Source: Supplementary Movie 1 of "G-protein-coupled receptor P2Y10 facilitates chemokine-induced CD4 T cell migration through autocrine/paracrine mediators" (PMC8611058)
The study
The authors ask what P2Y10, a G-protein-coupled receptor, does in CD4 T cells. They compare cells from control mice with cells from mice lacking P2Y10 in CD4 T cells, including how the cells behave when exposed to chemokines.

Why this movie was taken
It is an example of the automated cell tracking used in the directed-migration assay. Mouse CD4 T cells are suspended in a collagen I gel in the narrow channel of an ibidi μ-Slide Chemotaxis chamber. Medium with the chemokine CCL19 (100 ng/ml) fills one reservoir and medium without it the opposite one; which side holds CCL19 is not stated, nor is the genotype of the cells shown. Single phase-contrast view, 4× objective, no fluorescent marker. Coloured lines are tracks added by software (Imaris), not a stain; the small bar at lower right is a time colour scale with a clock. The methods give one image per minute for 4 h, after 30 min for the gradient to form; the file has 200 frames. Scale bar at lower left, apparently 100 µm (small print).

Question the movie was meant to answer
How do individual CD4 T cells move in a CCL19 gradient, in terms of distance, speed and directness?

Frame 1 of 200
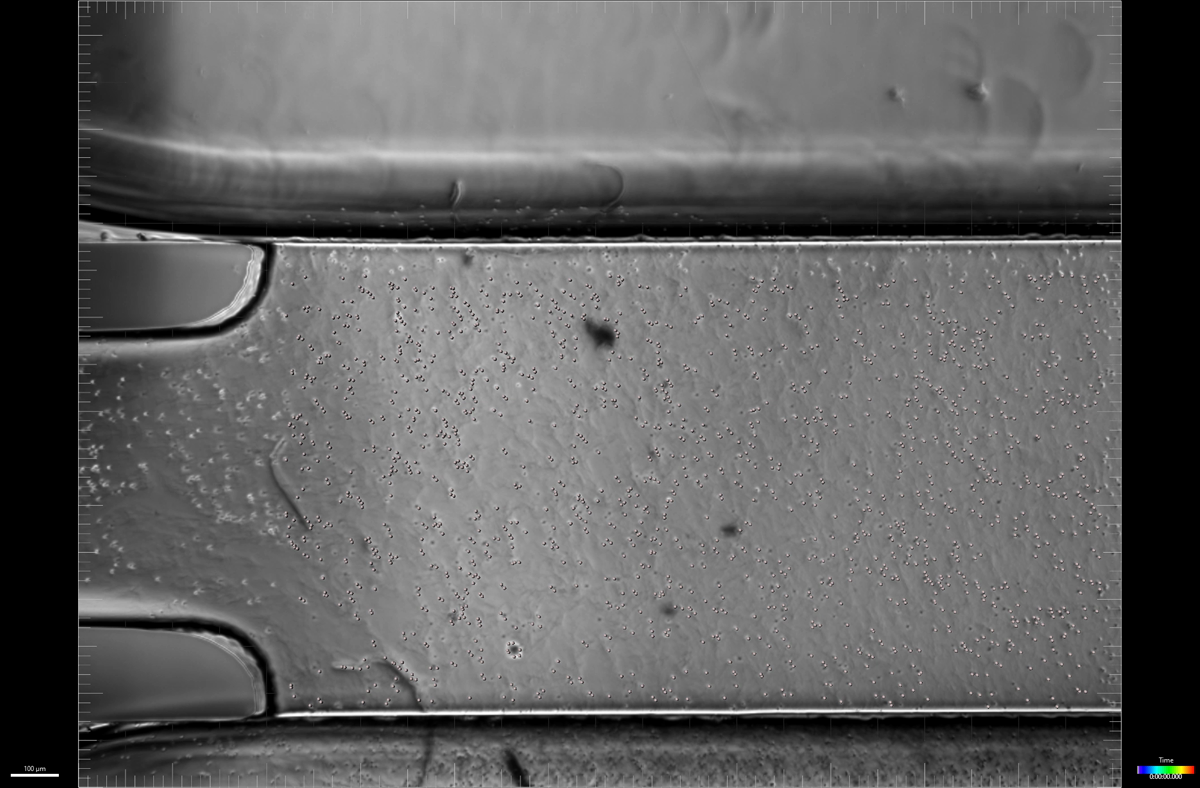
Mouse CD4 T cells sit in a collagen I gel that fills the narrow channel between two reservoirs, one of which supplies CCL19. Diffusion should set up a gradient across the channel, from one long edge to the other. It has had about 30 minutes to form and is probably still shallow: in this chamber design a dye gave only a shallow gradient at one hour and a steady one after 8 to 12 hours (PMC3118187). T cells sense CCL19 through CCR7. In other work, this Gi-coupled receptor drives Rac-dependent actin protrusion at the front, while RhoA and myosin II contract the rear and squeeze the cell through the fibres in a fast, amoeboid crawl that needs little integrin adhesion. The study asks whether P2Y10 contributes to this response; the genotype here is not given, so this movie alone cannot show its role.

At time zero, about 1,700 T cells, each under a uniform marker drawn by the software, are dispersed through the gel, many in loose groups, with no obvious crowding along either reservoir edge. That gives a baseline for later directedness. The markers hide cell shape, so polarity cannot be judged, and a single frame cannot separate motile from resting or dead cells. Cells near the filling port carry no marker, probably because they lie outside the analysed region. A few dozen cell-sized bodies already lie outside the gel edge, on the dark shoulder of the visible reservoir, probably left there at loading.

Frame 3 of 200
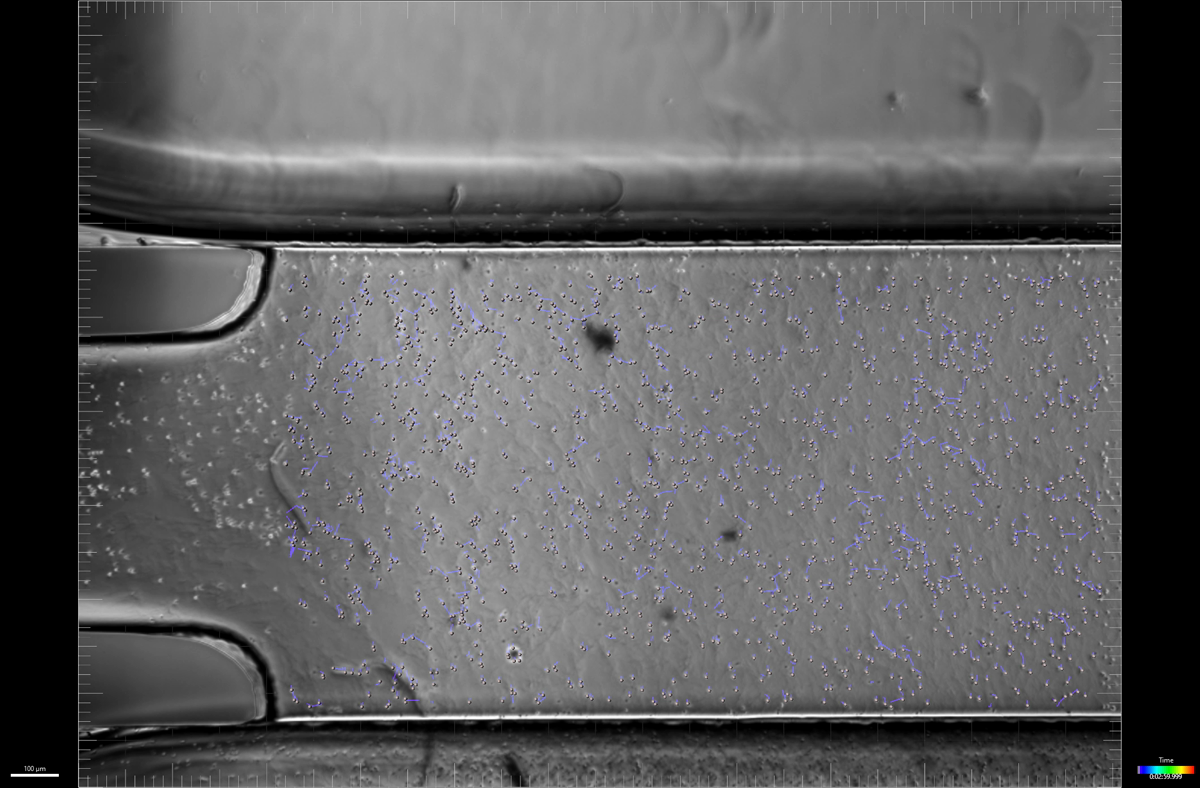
Most of the CD4 T cells have hardly moved yet. The clock shows about three minutes, and many groups keep recognisable arrangements, so any crawling is probably short steps by individual cells. The whole chamber also shifts by roughly 10 µm, channel edges included. In other work, T cells in collagen crawl at several µm per minute, so this drift is as large as real migration and must be subtracted before speed or direction means anything.

The first tracks are mostly short and point in mixed directions, with no visible bias toward either reservoir. Some run 50 to 100 µm and link neighbouring cells. That would require tens of µm per minute, faster than T cells usually crawl, so many probably join different cells rather than follow one. CCR7 may already be polarising actin at the cell front, but these frames cannot show it. The blurred cells near the filling port remain largely untracked, as expected.

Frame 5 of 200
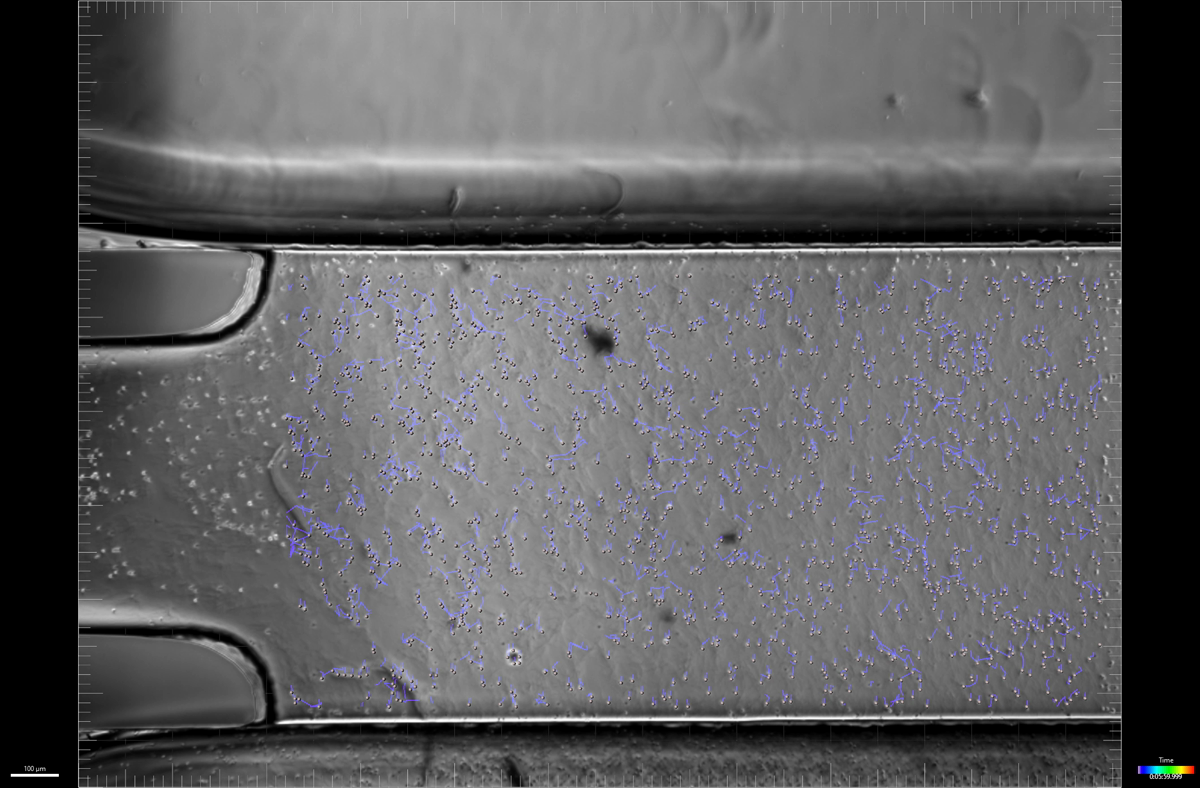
The CD4 T cells still show no collective response to CCL19. Tracks lengthen and branch in every direction, and cells are no more crowded at either reservoir edge. Some groups keep their arrangement while cells elsewhere shift against their neighbours, so motility is probably uneven: some cells crawl, while others rest, are dead or are trapped in collagen. Turning paths are plausible if internal actin polarity still outweighs a shallow CCR7 signal, but six minutes is too short to judge. The densest tangles lie where cells are crowded, as expected if tracks swap between neighbours, so their tortuosity need not be real turning.

The channel edges and debris shift another 5 µm or so across the channel, along the gradient axis. Uncorrected, this would mimic or mask chemotaxis, biasing directness as well as speed. The clock advances 1.5 minutes per frame, not the one minute in the methods, so speeds based on the stated interval would be inflated by half.

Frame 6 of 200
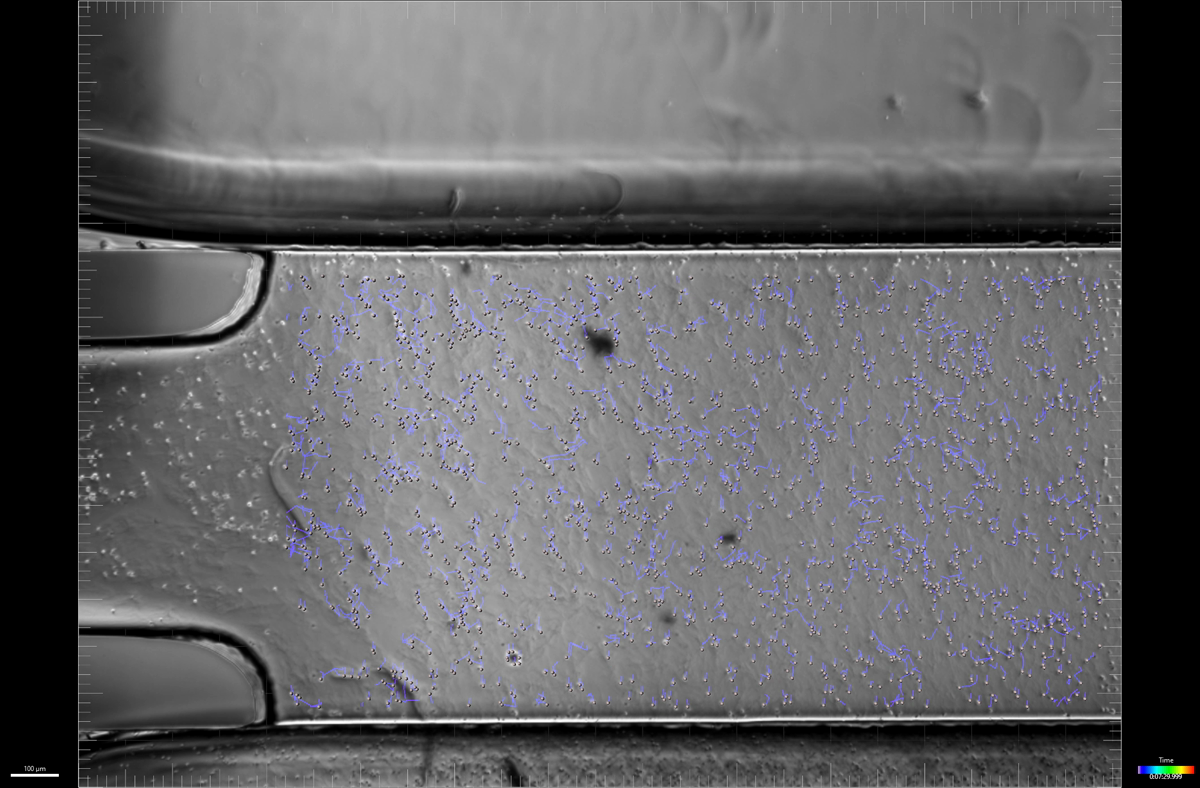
The CD4 T cells still show no shared advance along the CCL19 axis. Over these 90 seconds most positions in the gel are unchanged to within a few µm, while a minority shift relative to their neighbours in differing directions. The channel edges and debris hold nearly still, so the small displacements here are less contaminated by drift. That fits resting or trapped cells alongside a few crawlers, perhaps because CCR7 signalling has not yet stabilised a front facing the gradient, though so short a step cannot exclude slow migration.

Many tracks share a short stub running across the channel, matching the earlier drift in length and axis. This is probably stage movement, not chemotaxis.

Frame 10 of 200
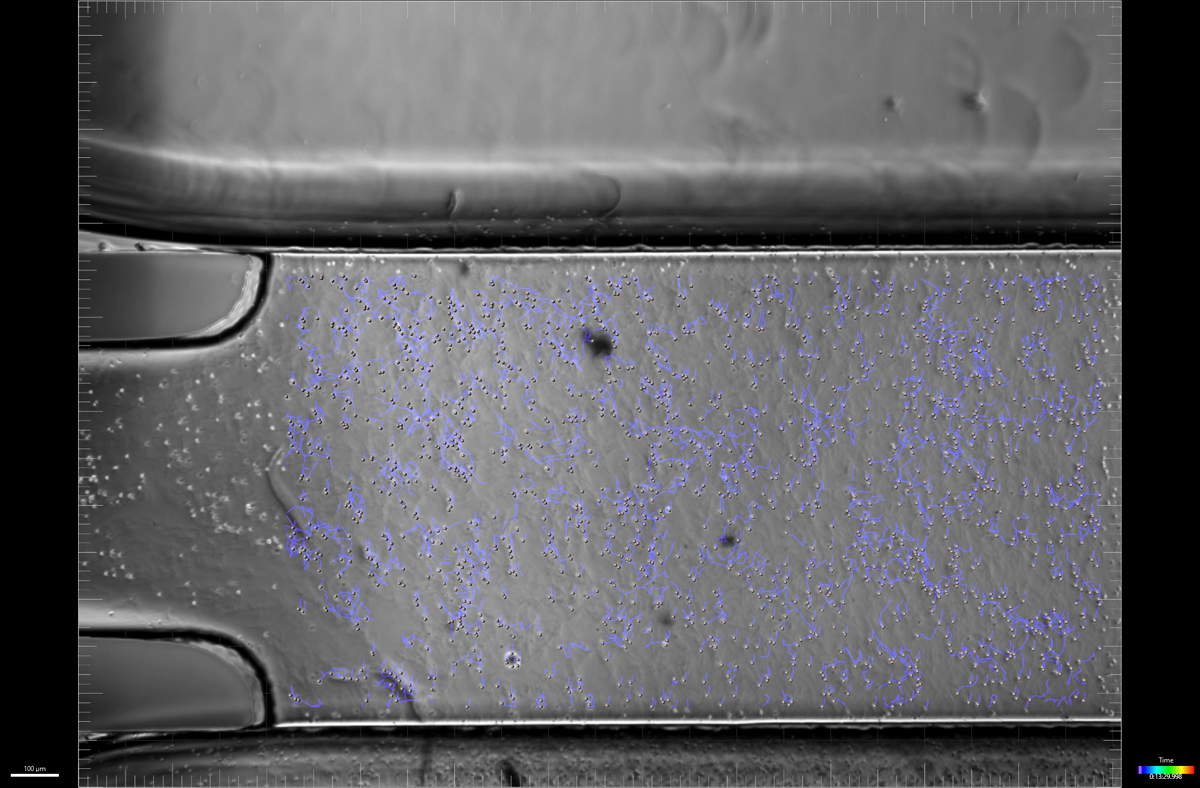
The CD4 T cells continue to explore the gel individually, with no shared advance toward either reservoir. Over these six minutes, tracks fill in around cells across the gel, but their segments point every way and neither edge gains cells. That fits a mixed population in which crawlers turn often and others stay put, probably because CCR7 signalling is not yet holding the actin-rich front toward CCL19. It is weak evidence against chemotaxis: even at 5 µm per minute, a straight-moving cell would cover about 30 µm of a channel roughly 1 mm wide, so crowding is not expected yet.

The unmarked cells near the filling port give a check independent of tracking. Many keep recognisable groupings while a few shift locally, supporting uneven motility, although resting and dead cells look alike. The dense tracks along the gel crease near one edge are suspect, since the software has probably marked the crease itself as cells.

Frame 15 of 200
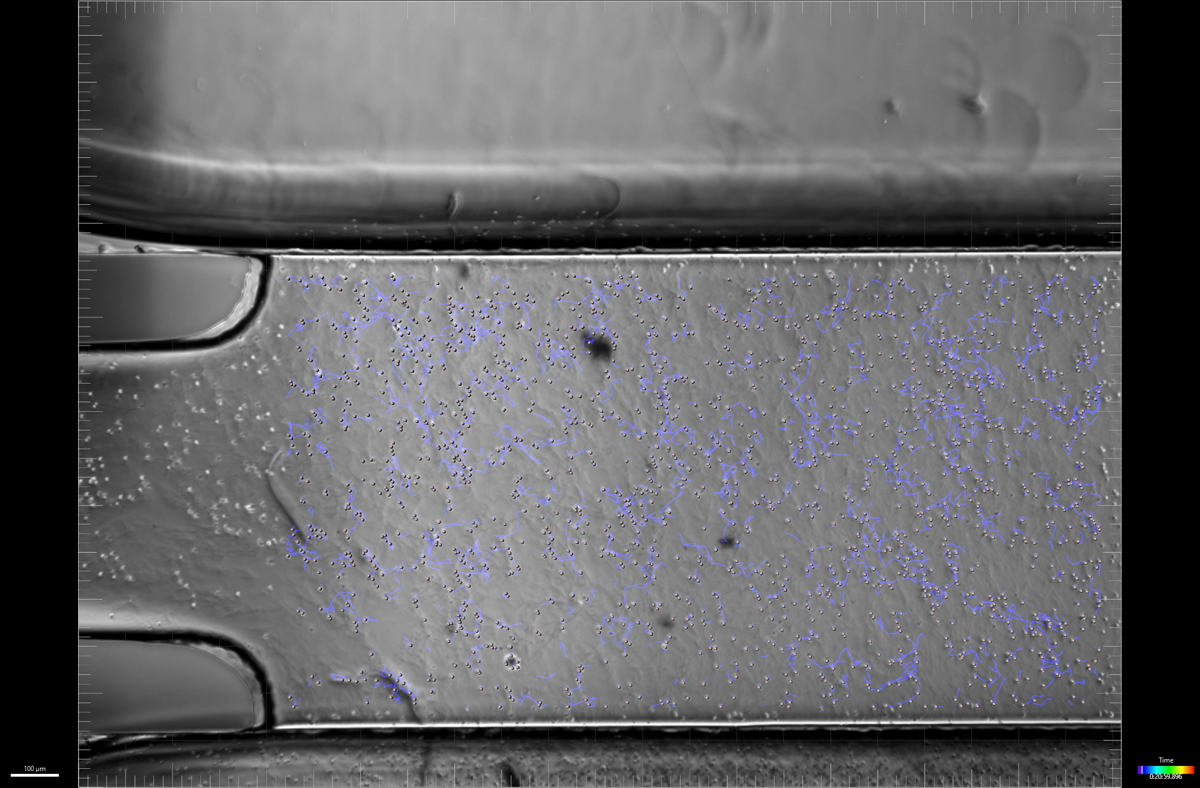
Some CD4 T cells are still searching the gel individually, while many hold their place. Over these 7.5 minutes, untracked cells near the filling port change their spacing, with neighbours shifting in different directions while a few bright clumps stay put. Part of this is refocusing, since those cells sharpen as the chamber drifts another 4 µm across the channel, so only the larger shifts between neighbours are probably real crawling. Neither reservoir edge visibly gains cells. Brief CCR7 signals may be biasing some fronts, but a bias could emerge only as paths lengthen.

The tracks thin out, most clearly near the port and the adjacent crease, although the cells there remain. The display seems to show only recent movement, so the stubs left by the earlier drift are probably dropping out; fewer moving cells could also contribute. Earlier notes treated the tracks as accumulating, but their density is not a cumulative record of movement. The loss of the straight segments beside one reservoir edge also suggests false detections.

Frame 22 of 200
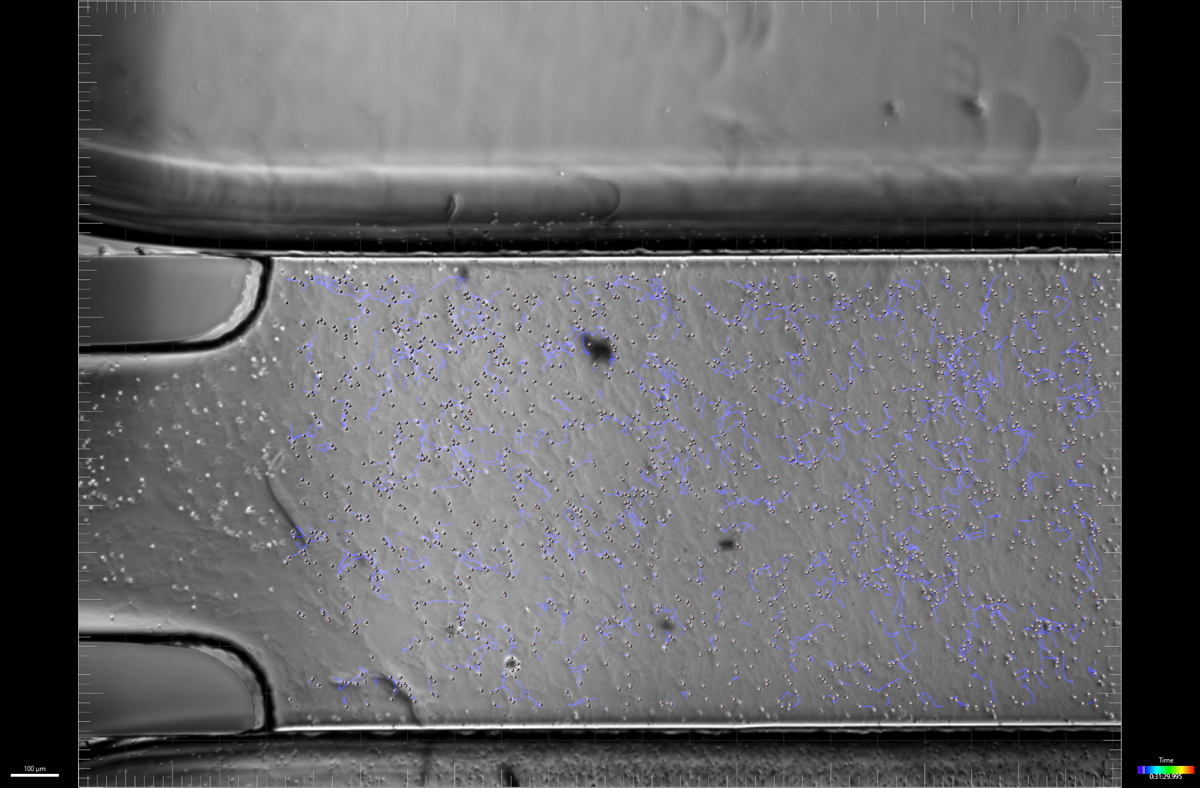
The moving CD4 T cells begin to lean toward the visible reservoir. Over these 10.5 minutes roughly one tracked cell in twenty makes a clear step of more than 4 µm in any 90 seconds, and these steps run somewhat more often toward that reservoir than away, with no preference along the channel; the first minutes showed no such lean. Neighbours that rest do not shift with them, so gel or stage movement is not the cause. If CCL19 lies on that side, weak CCR7 steering of a mostly random walk would fit, as reported for human T cells in a CCL19 gradient (PMC8033042). Without a CCL19-free comparison, other causes stay open. Most other cells barely move, and neither edge visibly gains or loses cells.

The tracks change gradually, and many earlier paths have been replaced, supporting a display of recent movement. Paths of roughly 50 µm over about ten minutes would mean about 5 µm per minute, plausible for T cells in collagen. The densest paths lie among crowded cells, so identity swaps remain likely. The chamber drifts about 5 µm along the gradient axis, enough to bias slow cells' displacement but not to explain rearrangement between neighbours.

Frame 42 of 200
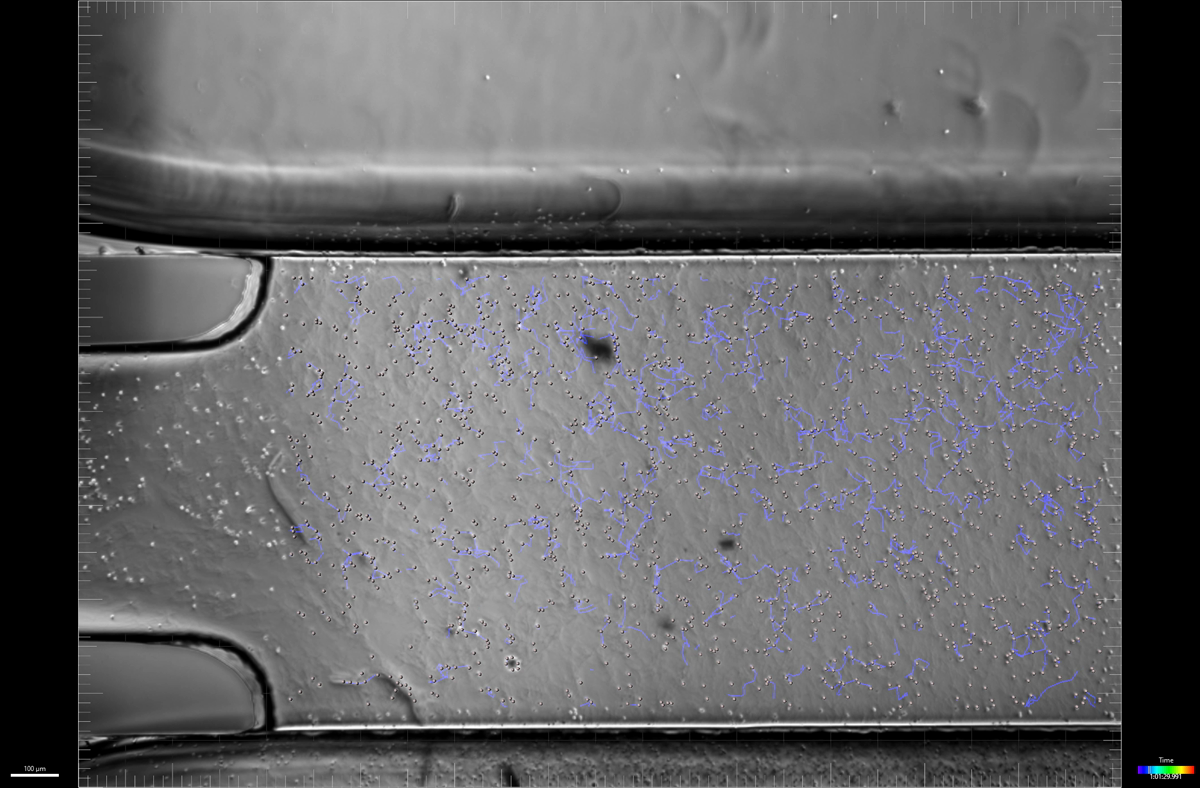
Loose cells are now collecting outside the gel, and they come from two directions. Over these 30 minutes, several cell-sized bright bodies line up at the foot of the visible reservoir's shoulder, where almost none lay before. One travels in from far out on the reservoir floor, covering about 270 µm toward the gel at 20 to 25 µm per minute, too fast for sustained T cell crawling. Another leaves the gel side of the shoulder, where bodies have lain since the start, and moves away from the gel, first at about 16 µm per minute and then slower. Fluid or gravity probably carries them to a common line. A few others come to rest roughly 400 µm out. Bodies leaving the shoulder may once have been gel cells, but CCR7-guided exit is not shown.

Within the gel, at least half the T cells keep their position to within a few µm. The movers still lean slightly toward the visible reservoir, and recent track is nearly twice as dense in the half nearer it, although cells are only about a tenth more numerous there. Motility is therefore probably higher on that side, as chemokinesis through CCR7 would predict if CCL19 enters there. The chamber hardly shifts between these two time points.

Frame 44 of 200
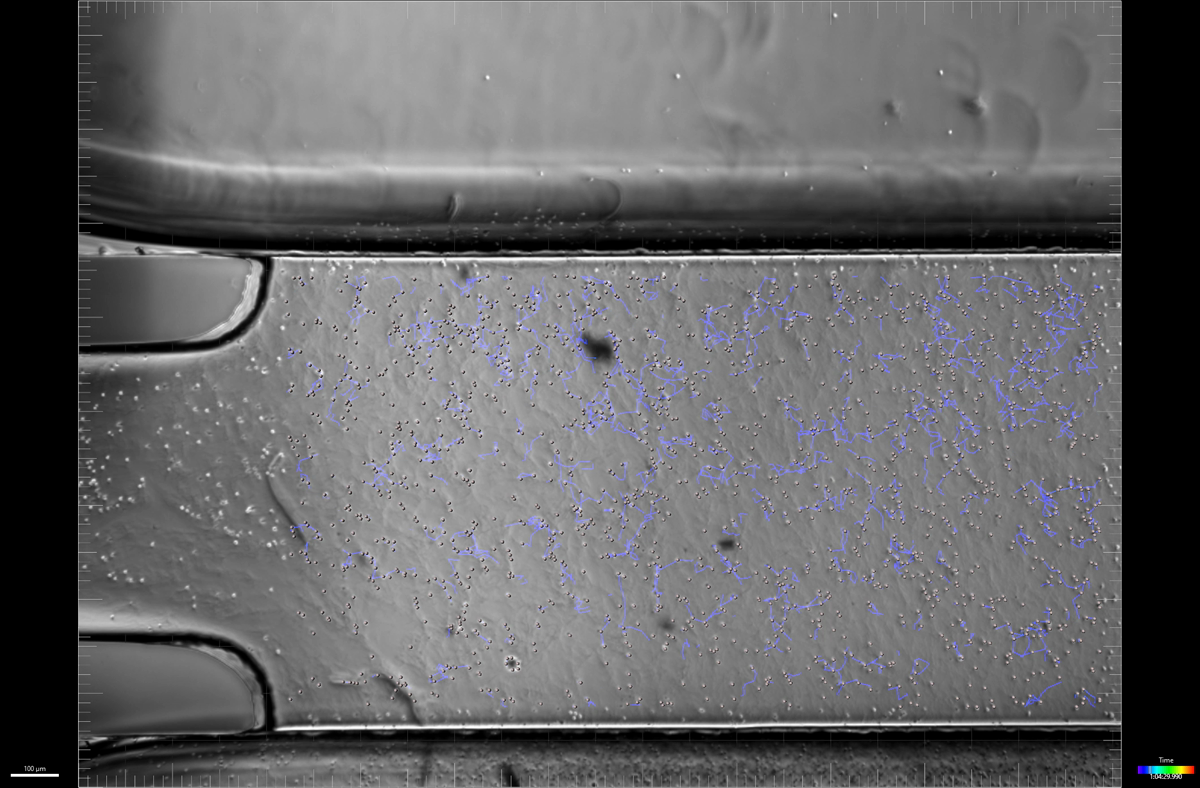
The CD4 T cells in the gel mostly keep their arrangement over these three minutes, with small, uncoordinated shifts between neighbours and no advance toward either reservoir. This fits slow, turning crawls alongside resting or trapped cells, and is too short to test any CCR7-driven bias.

Outside the gel, one body moves off the dark shoulder, away from the gel edge, by about 50 µm at 16 µm per minute, and a second follows the same direction for about 20 µm. Bodies from the gel side are thus supplying the line at the shoulder's foot. At the line itself, a few shift along it by roughly 15 to 25 µm in opposite directions, while those farthest from the gel scarcely move, as settled, inactive or dead cells would. Crawling could account for the slower shifts, but the line also looks like a place where converging flow or settling brings loose cells together.

Beside the gel crease, a long piece of track vanishes in one frame, which suggests linking errors or an ended track rather than a cell changing its behaviour.

